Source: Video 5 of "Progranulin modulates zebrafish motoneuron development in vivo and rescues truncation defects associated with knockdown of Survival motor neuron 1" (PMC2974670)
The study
The authors use zebrafish embryos to ask what the secreted growth factor progranulin does in motoneuron development. They lower zebrafish progranulin-A with antisense morpholinos injected at the 1- to 2-cell stage, add progranulin mRNA, or do both, and then examine motoneurons and behaviour.

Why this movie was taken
It belongs to a set of touch-response and swimming tests on uninjected and injected embryos. The embryos here were co-injected with the progranulin-A morpholino (10 ng in the methods) and zebrafish progranulin-A mRNA (100 pg), and filmed at 48 h. The text is not consistent about which of two morpholinos was used. The movie is a single greyscale transmitted-light view of several whole embryos in a dish, with no fluorescent marker. A dark tapered object at upper left in the first frame is not identified in the paper; it may be the tool used for touching. No clock, frame interval or scale bar is given.

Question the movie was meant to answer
How do embryos given both the morpholino and the mRNA behave when touched, and do they swim, and if so how?

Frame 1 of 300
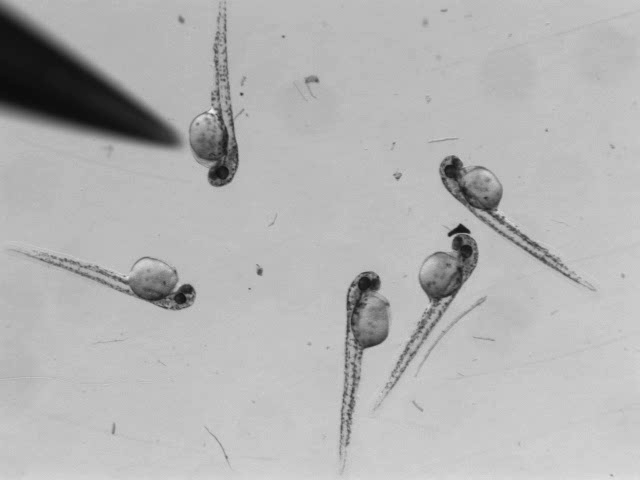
These five dechorionated zebrafish embryos each carry a young escape circuit, which the experiment is about to test by touch. In zebrafish generally, a touch excites trigeminal neurons in the head or Rohon-Beard neurons in the trunk and tail. Hindbrain reticulospinal cells, including the Mauthner cells, and spinal interneurons pass the signal to motoneurons, whose axons drive the segmental muscle. By 48 h a normal embryo answers with a fast body bend and then a short burst of swimming, as the two sides contract alternately.

The morpholino should lower progranulin-A, and the co-injected mRNA should resupply it. Swimming will therefore test whether the circuit's motor output works under both treatments, though it cannot show the motor axons themselves or separate nerve from muscle faults.

At present the embryos seem to be at rest, lying mostly on their sides with sharp outlines and no bent tails. Pigmented eyes, melanophore rows along the trunk and tail, and a large remaining yolk fit about two days of development. The trunks are essentially straight, so no gross curvature should hinder swimming. The dark tapered object, probably the touching tool, lies out of focus beside one embryo's yolk, and contact is not evident. That embryo has not visibly responded.

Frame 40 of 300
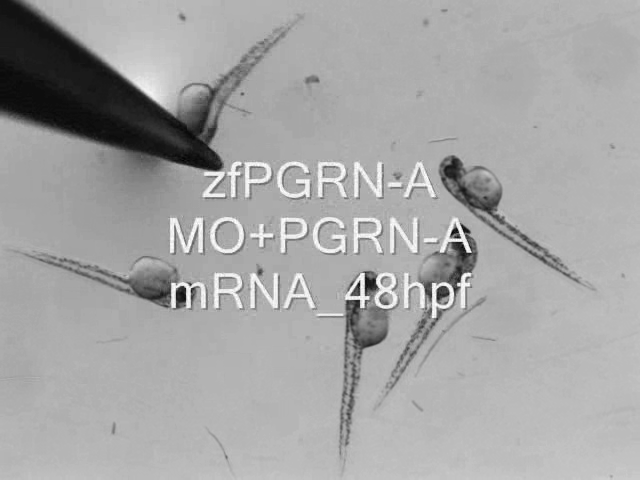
The embryo under the tool has now answered touch with a fast bend, so its touch endings can drive trunk muscle. The tool lies at the head for most of the interval, where trigeminal endings in the skin could be excited, and the embryo at first stays still with a straight tail. Then, within a single exposure, its yolk and trunk blur together and the straight tail largely vanishes from its line, swept to one side as a short, broad fan. In the next exposure the body is extended again, with the trunk at a new angle and only a gentle curve.

The tip hardly moves over those exposures. It could push or roll the animal, but could hardly fold the tail and release it so quickly, so a contraction on one side of the trunk fits best. In zebrafish, head touch recruits hindbrain reticulospinal cells that excite motoneurons on the opposite side (PMC4904276), which is the probable route here.

The embryo does not travel: its yolk ends within about its own width of where it began, so swimming is not yet shown. The pause before the bend is not a reflex latency, because the moment of effective contact is hidden and the tip may have pinned the head. The other four embryos keep their positions, so the response is local to the probed animal.

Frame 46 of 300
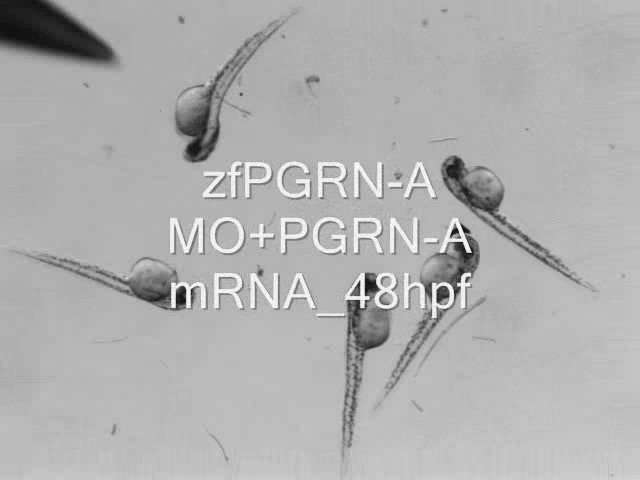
The probed embryo neither bends again nor swims away, so its response to this first touch remains a single brief bend. The tool tip presses at the head once more, and the trunk and tail shift only slightly as it does so. The tool then lifts away, exposing an intact head curved against the yolk, while body position barely changes.

The trunk muscle seems to have relaxed soon after the bend, since only a gentle curve remains and it stays the same with and without contact. That curve is therefore more likely a resting posture after the embryo rolled than a contraction still being held. A very fast twitch could still fall between exposures, but a sustained swim should have moved the animal.

This single trial cannot show that the mRNA failed to restore motor function. A bend without swimming could mean that the touch was weak, that the tool pinned the head, or that the circuit that turns a bend into rhythmic beating was not recruited this time. The untouched embryos remain at rest.

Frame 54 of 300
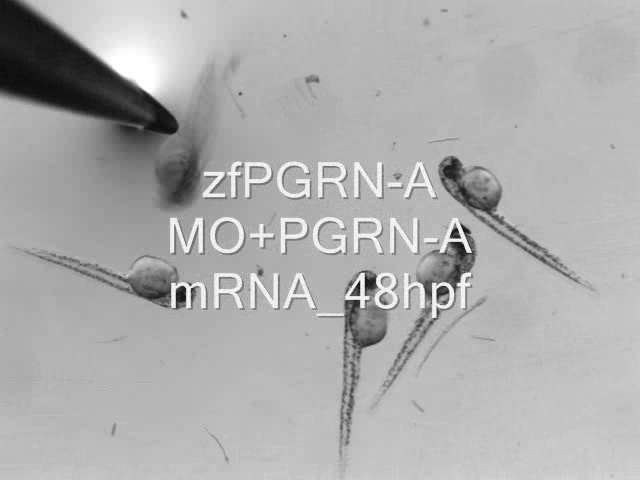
The probed embryo is displaced during a second contact, but this cannot yet be called swimming. The tool returns, this time to the yolk, where touch endings in the overlying skin could trigger the escape circuit. At first the embryo stays beside the tip while its head and tail soften in outline, probably as the body tilts or shifts. Then it moves headfirst by roughly a yolk's width, and its trunk swings to a steeper angle and blurs strongly.

A headfirst shift not quite in line with the tool's thrust would fit motoneurons driving a brief trunk contraction. A push, or water dragged by the tool, could do the same, and the glare and shadow around the tip suggest a disturbed water surface that may itself blur the animal. No tight bend or alternating tail beat can be resolved. The unprobed embryos keep their postures, shifting together only slightly, so none shows its own response. Whether the animal travels on after the tool withdraws will be more telling.

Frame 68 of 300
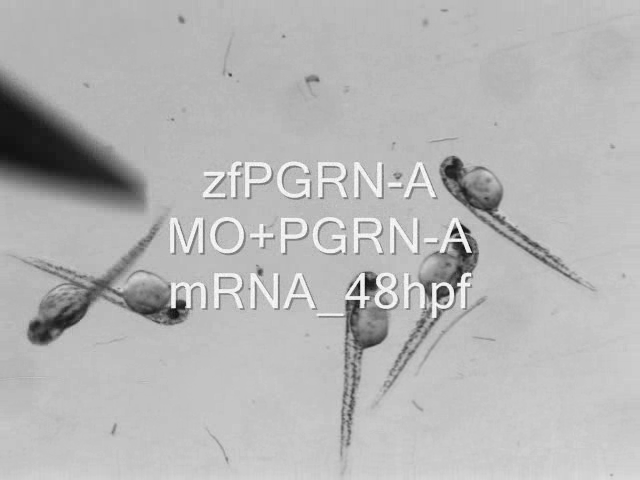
The probed embryo now swims, so the circuit from touch endings to trunk muscle works in this animal. It keeps travelling headfirst for roughly a body length after the tool lifts away, veering from its first heading, which a push or dragged water would hardly sustain. Its tail stays blurred and at moments appears in two diverging positions within one frame. That fits rapid side-to-side beating, too fast for the camera, probably with motoneurons on the two sides firing in turn. The displacement noted at the second contact was therefore probably the start of this swim.

The embryo crosses its neighbour and ends beyond it with a straight tail, its head and tail still soft in outline, as if the burst is just finishing. The neighbour shifts slightly when reached but does not swim, so it was probably just nudged.

This fits preserved or restored motor output with both reagents, though one animal without its controls cannot demonstrate rescue. The tool is now approaching its tail again.

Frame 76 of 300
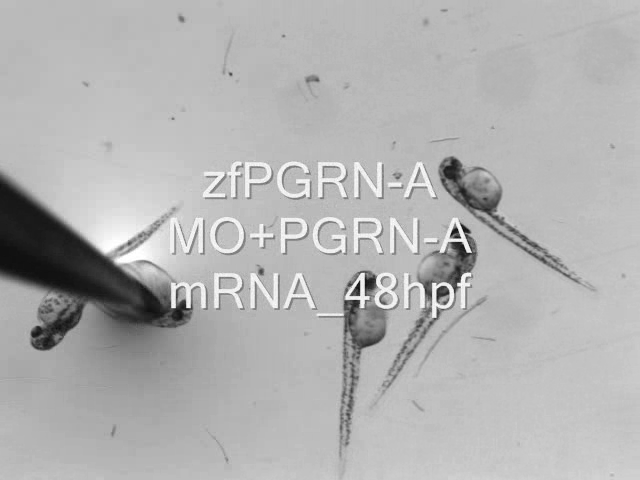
The swimmer has returned to rest, and the touch test now moves to the neighbour it crossed. The swimmer comes into focus in almost the same place where its run ended, its tail straight and one eye now distinct, probably by sinking and tilting onto the dish floor. Zebrafish at this age have no inflated swim bladder, so they sink once motoneurons stop driving the tail. That fits a short, self-ending burst rather than continuous swimming.

The tool passes over the swimmer's tail without evoking a second burst, perhaps without touching it, and its tip comes into focus at the neighbour's head and yolk. Trigeminal endings there could start an escape, but the neighbour stays put with no evident bend. Its yolk outline briefly doubles and looks swollen, which a nudge and the distorted water surface could explain. Contact is very recent, so this is not yet a failed response.

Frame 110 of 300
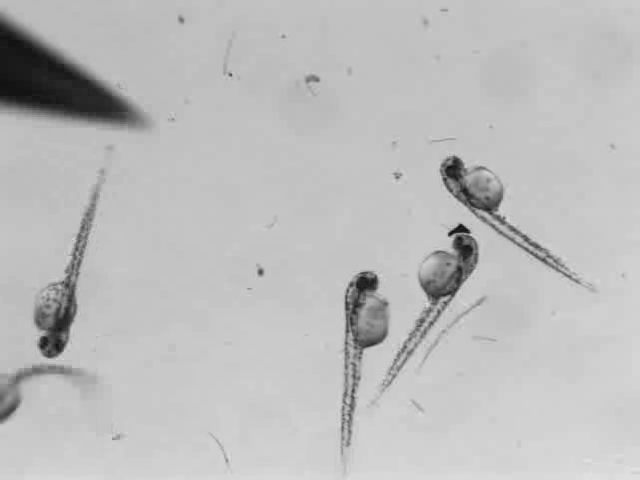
The second embryo now escapes from a touch to the head, so the lack of response seen so far was not a failure. It stays in place while the tool rests on its head and yolk, then blurs and slips from under the tip. Its head, which had pointed away from the swimmer's, now leads in nearly the opposite direction. That reversal fits a strong one-sided contraction, probably driven through trigeminal and hindbrain reticulospinal neurons, though the tool hides the turn itself.

After the tool lifts clear, the embryo keeps travelling headfirst. Its tail appears in two positions at once, then in a strong curve as its head passes the field edge. This fits alternating motoneuron drive. The pause before escape is not a measured latency, since the tool may have pinned it.

The first swimmer, which lay across this animal, is jolted as it turns: its whole body blurs for one exposure, shifts by about half a yolk's width and settles again, its tail soon straight. It then pivots slowly. A collision explains this best, though a brief twitch of its own cannot be excluded, and no swim follows. Two animals have now swum, strengthening the evidence for working motor output, but rescue still needs the controls.

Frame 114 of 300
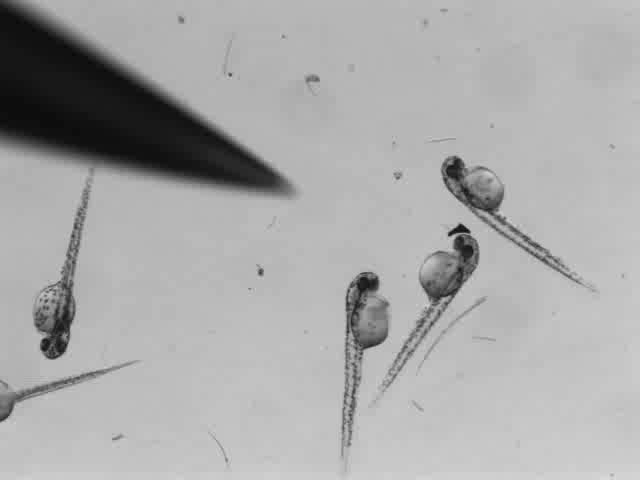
The second embryo's escape burst now ends: its motoneurons have probably stopped firing, and the trunk muscle relaxes. Its strongly curved tail straightens within a few frames and then holds a sharp outline, while its yolk stays at the field edge without advancing. Its head is out of view, so an obstacle there could have helped to stop it. As with the first swimmer, this fits a brief burst that shuts itself off, with no sign of sustained bending or of a tail left contracted.

The first swimmer turns only slightly and its melanophores sharpen while its tail stays straight, so it is probably settling passively as the wake dies away. The tool passes over or near its tail tip, still out of focus, without evoking a response, so contact is doubtful. The three untested embryos remain at rest as the tool moves toward them.

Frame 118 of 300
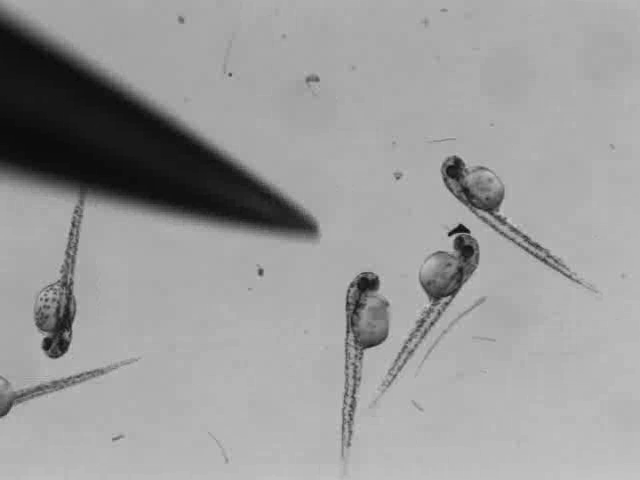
All five embryos are now at rest, and both swimmers stay quiet after their bursts. The second keeps its tail straight and sharply outlined with no further advance, so the motor circuit shows no renewed firing strong enough to move it. This supports the earlier reading of a brief burst that ended, although its head is still out of view and an obstacle could have helped to stop it.

The first swimmer also holds its position while the tool's shaft covers more of its tail tip. The shaft is out of focus and probably lies above the tail, so this is not a failed touch response.

The tool advances toward the three untested embryos but has not reached them. None bends or twitches, so the approach alone, with whatever water movement it causes, does not visibly trigger escape. This gives a quiet baseline for the next touch.

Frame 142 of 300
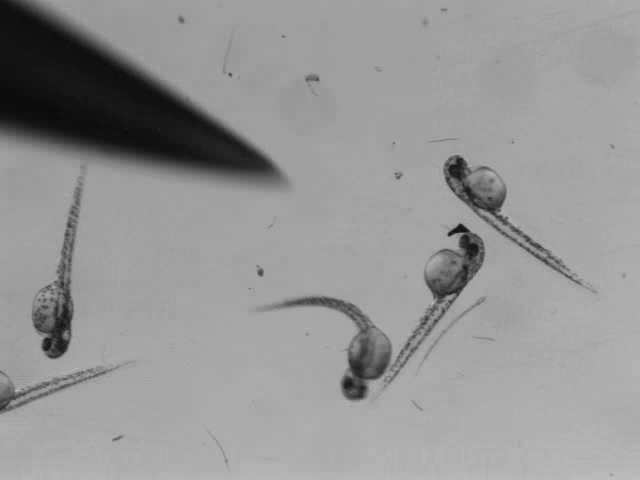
The third embryo now answers a touch to the head with a fast turn, so its touch endings can drive trunk motoneurons. It stays straight while the tip rests at its head. Then its outline doubles, with a faint curved tail alongside the straight one while the tool is still there, and a few frames later its head points almost opposite to its original heading. Such a bend and reversal fit strong one-sided muscle contraction, probably through trigeminal and reticulospinal neurons, and are hard to explain by a push.

Unlike the first two animals, it has so far mainly pivoted, moving its yolk less than its own width. Its tail stays curved to one side after the tool lifts clear. This may be lingering contraction, similar phases of separate beats, or bracing against the neighbour's tail, so alternating swimming is not yet shown. The neighbour does not respond, and neither earlier swimmer starts another burst.

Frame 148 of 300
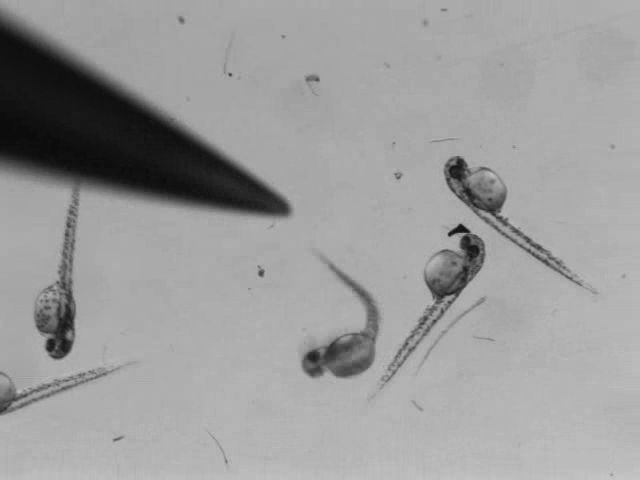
The third embryo is still actively contracting its trunk, and it makes a second fast turn with the tool clear of its body. Its tail curve first eases partway, then the head sweeps through about a quarter turn toward the curved side, blurring strongly while the yolk moves little. The trunk ends in a deeper bend, with the tail base nearly at a right angle to the yolk. A push cannot explain this, so motoneurons on that side have probably fired again rather than simply held one contraction. The head also swings away from the neighbour's tail, which weakens my earlier idea that bracing kept the bend.

The embryo is therefore mostly pivoting, not travelling like the first two swimmers. Every bend resolved here is to the same side. That could mean one side is driven more strongly, but opposite beats could fall between exposures, so a motor defect cannot be inferred. The other embryos stay at rest.

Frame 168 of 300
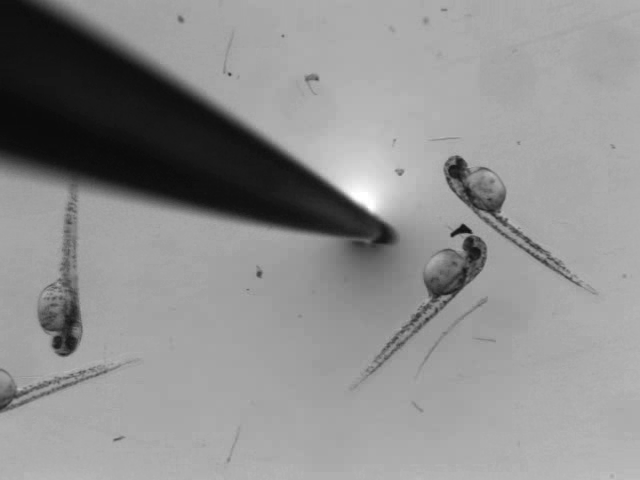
The third embryo now converts its turns into forward swimming, so its motoneurons can drive both an escape bend and propulsion. The deep tail curve opens, then the tail fans into several positions within one frame as the animal moves headfirst. It next appears nearly straight, and finally in two widely diverging positions as the embryo leaves the field. This fits rapid left-right beating, probably from alternating spinal output, and with the tool well clear a push cannot explain the travel. My earlier contrast with the first two swimmers therefore no longer holds: the pivoting was the opening phase of its escape, and a one-sided drive now looks unlikely. The end of its burst is out of view.

The fourth embryo's straight tail swings slightly as the swimmer passes, probably pushed by its wake. The first swimmer tilts to show both eyes as the tool disturbs the water, again without bending. The tool has not evidently touched the fourth embryo. Three animals have now swum after touch, consistent with working motor output, though rescue still needs the controls.

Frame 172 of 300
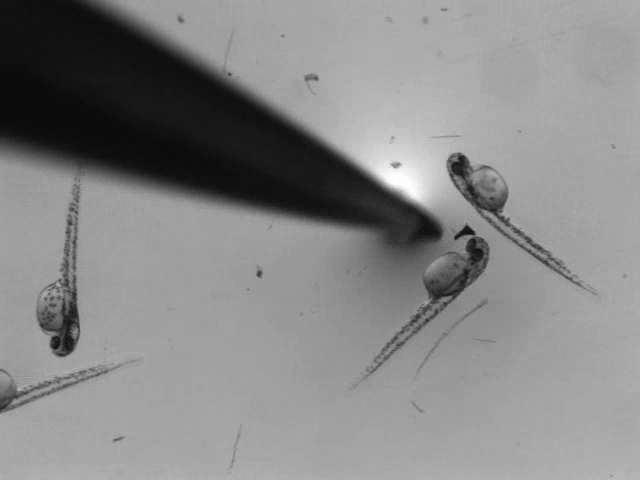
The two untested embryos have not launched an escape as the tool nears their heads, so neither the approach nor the water it moves has visibly driven their motoneurons to a bend. Both keep straight tails, sharp melanophore rows and the same headings. Their small shifts are shared by loose material beside them, which fits water flow or distortion by the disturbed surface rather than muscle contraction. The tip is still out of focus and short of their skin, so this is a quiet baseline, not a failed response.

The first swimmer rolls slightly back toward its side: one eye again dominates the view and the yolk's pigment spots sharpen, while its trunk and tail stay straight. It is probably settling passively, with its swimming circuit silent. The second swimmer also stays still. The third embryo remains out of view, so when its burst ends cannot be judged.

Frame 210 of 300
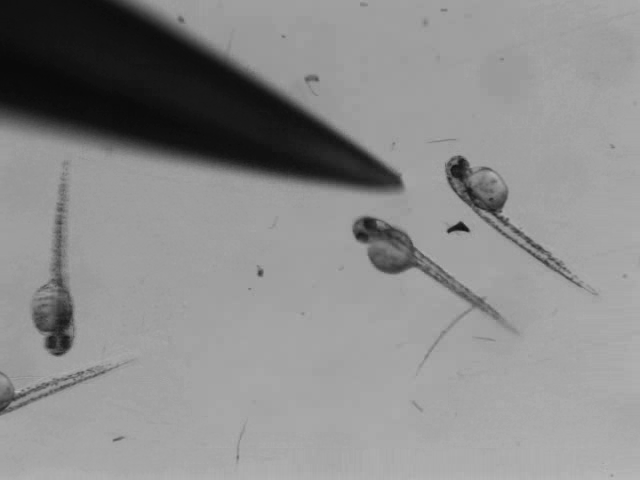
The fourth embryo answers its touch with an active turn, so its sensory endings can also recruit trunk motoneurons. It is nudged a little by the tip but keeps a straight tail through repeated presses around its head. Then, in one exposure, its tail folds back so far that the tip lies beside the yolk. In the next, the embryo has rotated about a quarter turn, its head has passed beneath the shaft and its tail is still strongly curved with a blurred end. The tool could have dragged the head, but hardly folded the tail so far, so one-sided muscle contraction, probably through trigeminal and reticulospinal neurons, fits better.

The tail then straightens, its tip still soft, with the tool clear. The yolk has moved little more than its own width, so propulsive swimming is not yet shown; this may be a brief escape or a pause within one.

The first swimmer tilts to show both eyes as the tool lifts, probably passively. The fifth embryo, still untouched, and the second stay quiet.

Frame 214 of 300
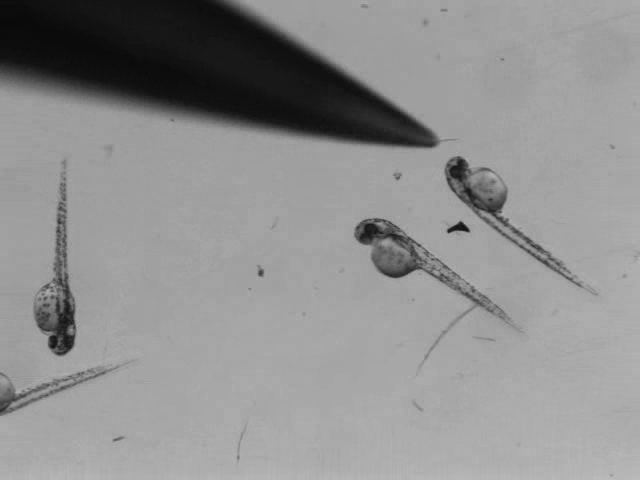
The fourth embryo comes to rest, so its touch response looks like a brief turn that ended rather than a pause before swimming. Its yolk hardly moves and its tail stays straight, while the trunk melanophores and head sharpen and one eye comes to dominate the view where two showed before. The animal is probably rolling onto its side and sinking, with its motoneurons quiet and trunk muscle relaxed. A weaker escape than the earlier swimmers' cannot be read as a motor defect, since touch strength and head contact with the tool varied.

The first swimmer rolls back to its side over the same few frames, again with a straight tail. Two separated animals rolling together as the tool shifts suggests moving water and passive settling, not muscle activity.

The tool tip now sharpens close to the fifth embryo's head without evident contact. That embryo keeps its posture, giving a quiet baseline for the last untouched animal. The second swimmer also stays at rest.

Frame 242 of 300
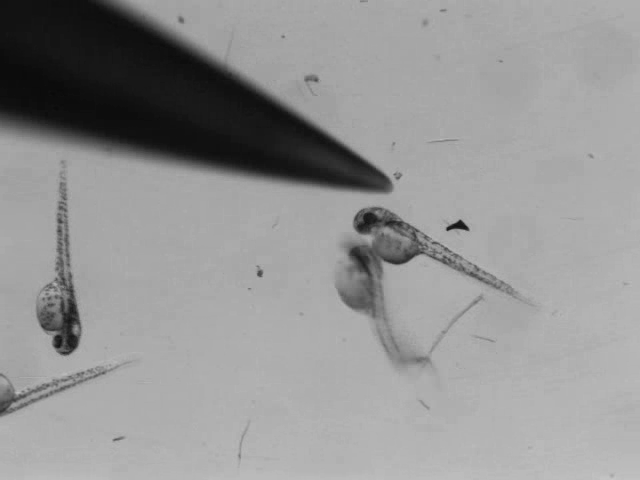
The fifth embryo answers a head touch with the longest swim so far, so its touch endings recruit both a fast turn and sustained propulsion. It stays straight while the tip rests on its head. Then it blurs, its head pointing almost opposite to before and its tail curved, which fits strong one-sided contraction, probably through trigeminal and reticulospinal neurons.

It runs to the field edge, turns there and comes back with its tail in two positions at once. Part of a blurred body stays in view at the edge in each successive exposure, so this is almost certainly one animal turning round and not another swimming in. With the tool clear, such travel and tail spread fit alternating motoneuron drive. The path curves back over roughly three body lengths to the fourth embryo's yolk, where the swimmer is still blurred with a sharply bent tail, so its burst is not evidently over.

The fourth embryo swings slightly but stays straight, probably moved by the wake. All five have now responded to touch, four by swimming, though rescue still needs the controls.

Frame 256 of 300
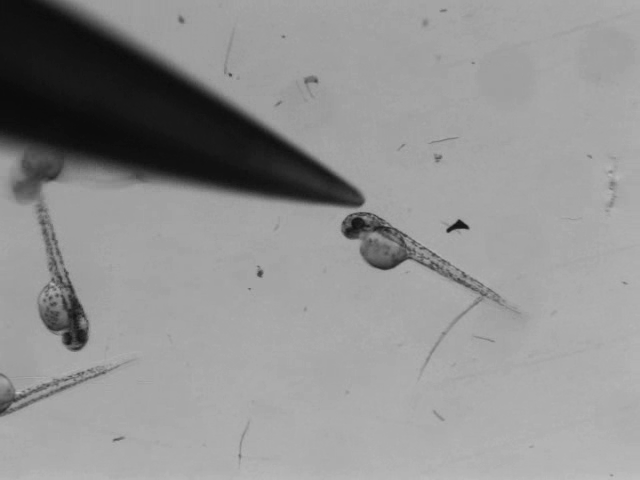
The fifth embryo is still swimming, so its spinal circuit sustains rhythmic drive well beyond the opening turn. It passes the fourth embryo's head and goes under the tool shaft, its tail tip splayed into two positions. It then turns about a quarter turn and runs along the shaft for up to one and a half body lengths, its tail first strongly curved and then trailing. This fits alternating motoneuron drive, with stronger contraction on one side steering the turn. The turn occurs at the tool, so a second touch or simple deflection may have prompted it, but the nearly still tool cannot have carried the animal so far.

The swimmer, still blurred, reaches the first swimmer's tail, so its burst has not evidently ended. The first swimmer pivots with a straight trunk, probably pushed. The fourth embryo shifts slightly without bending, although the passing tail may have brushed its head. The second remains at rest.

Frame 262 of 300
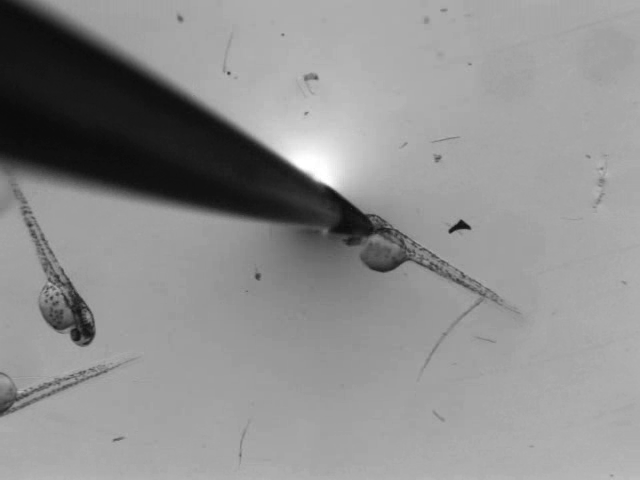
The fourth embryo is now being tested again and has not yet responded, so its motoneurons show no output strong enough to bend the trunk. The tool hovers beside its head, then enters the water and comes into focus over the head and nape, where trigeminal endings could be excited. The tail stays straight and the melanophores sharp. Contact is only a few frames old and the tip may be pinning the head, so this is not a failed reflex. A renewed escape would show whether this animal, which earlier only turned, can also swim.

The fifth embryo drifts past the first swimmer's tail to the field edge, covering only about a yolk's width or two. This is slower than its earlier run, so its burst is probably waning into a glide, although it is mostly out of view. The first swimmer pivots and rolls with a straight tail, probably pushed by the passing body or water. The second remains at rest.

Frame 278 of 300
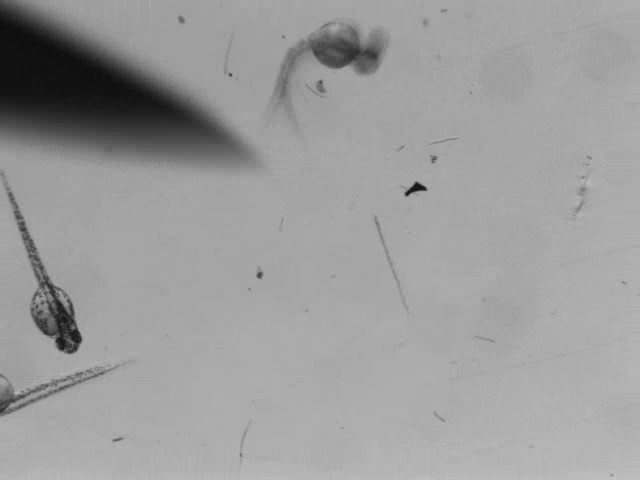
The fourth embryo now swims on its second head touch, so its spinal circuit can generate propulsion as well as the single turn it gave before. It stays straight while the tip rests on its head. Then it blurs and slips past the tool, its tail bending and appearing in two positions at once. Its head at first leads roughly along its old heading, then swings round to nearly the opposite side. By now its yolk lies about three quarters of a body length from where it began, and with the tool lifted away its tail is still splayed, so the burst is not over. This fits alternating motoneuron drive with stronger contraction on one side steering the turn.

Its earlier short response therefore probably reflected a weaker stimulus or chance variation rather than a motor limit. All five embryos have now swum after touch, which fits working motor output with both reagents, though rescue still needs the controls.

The first swimmer rolls to show both eyes with a straight tail, probably passively as the tool disturbs the water. The second stays quiet.

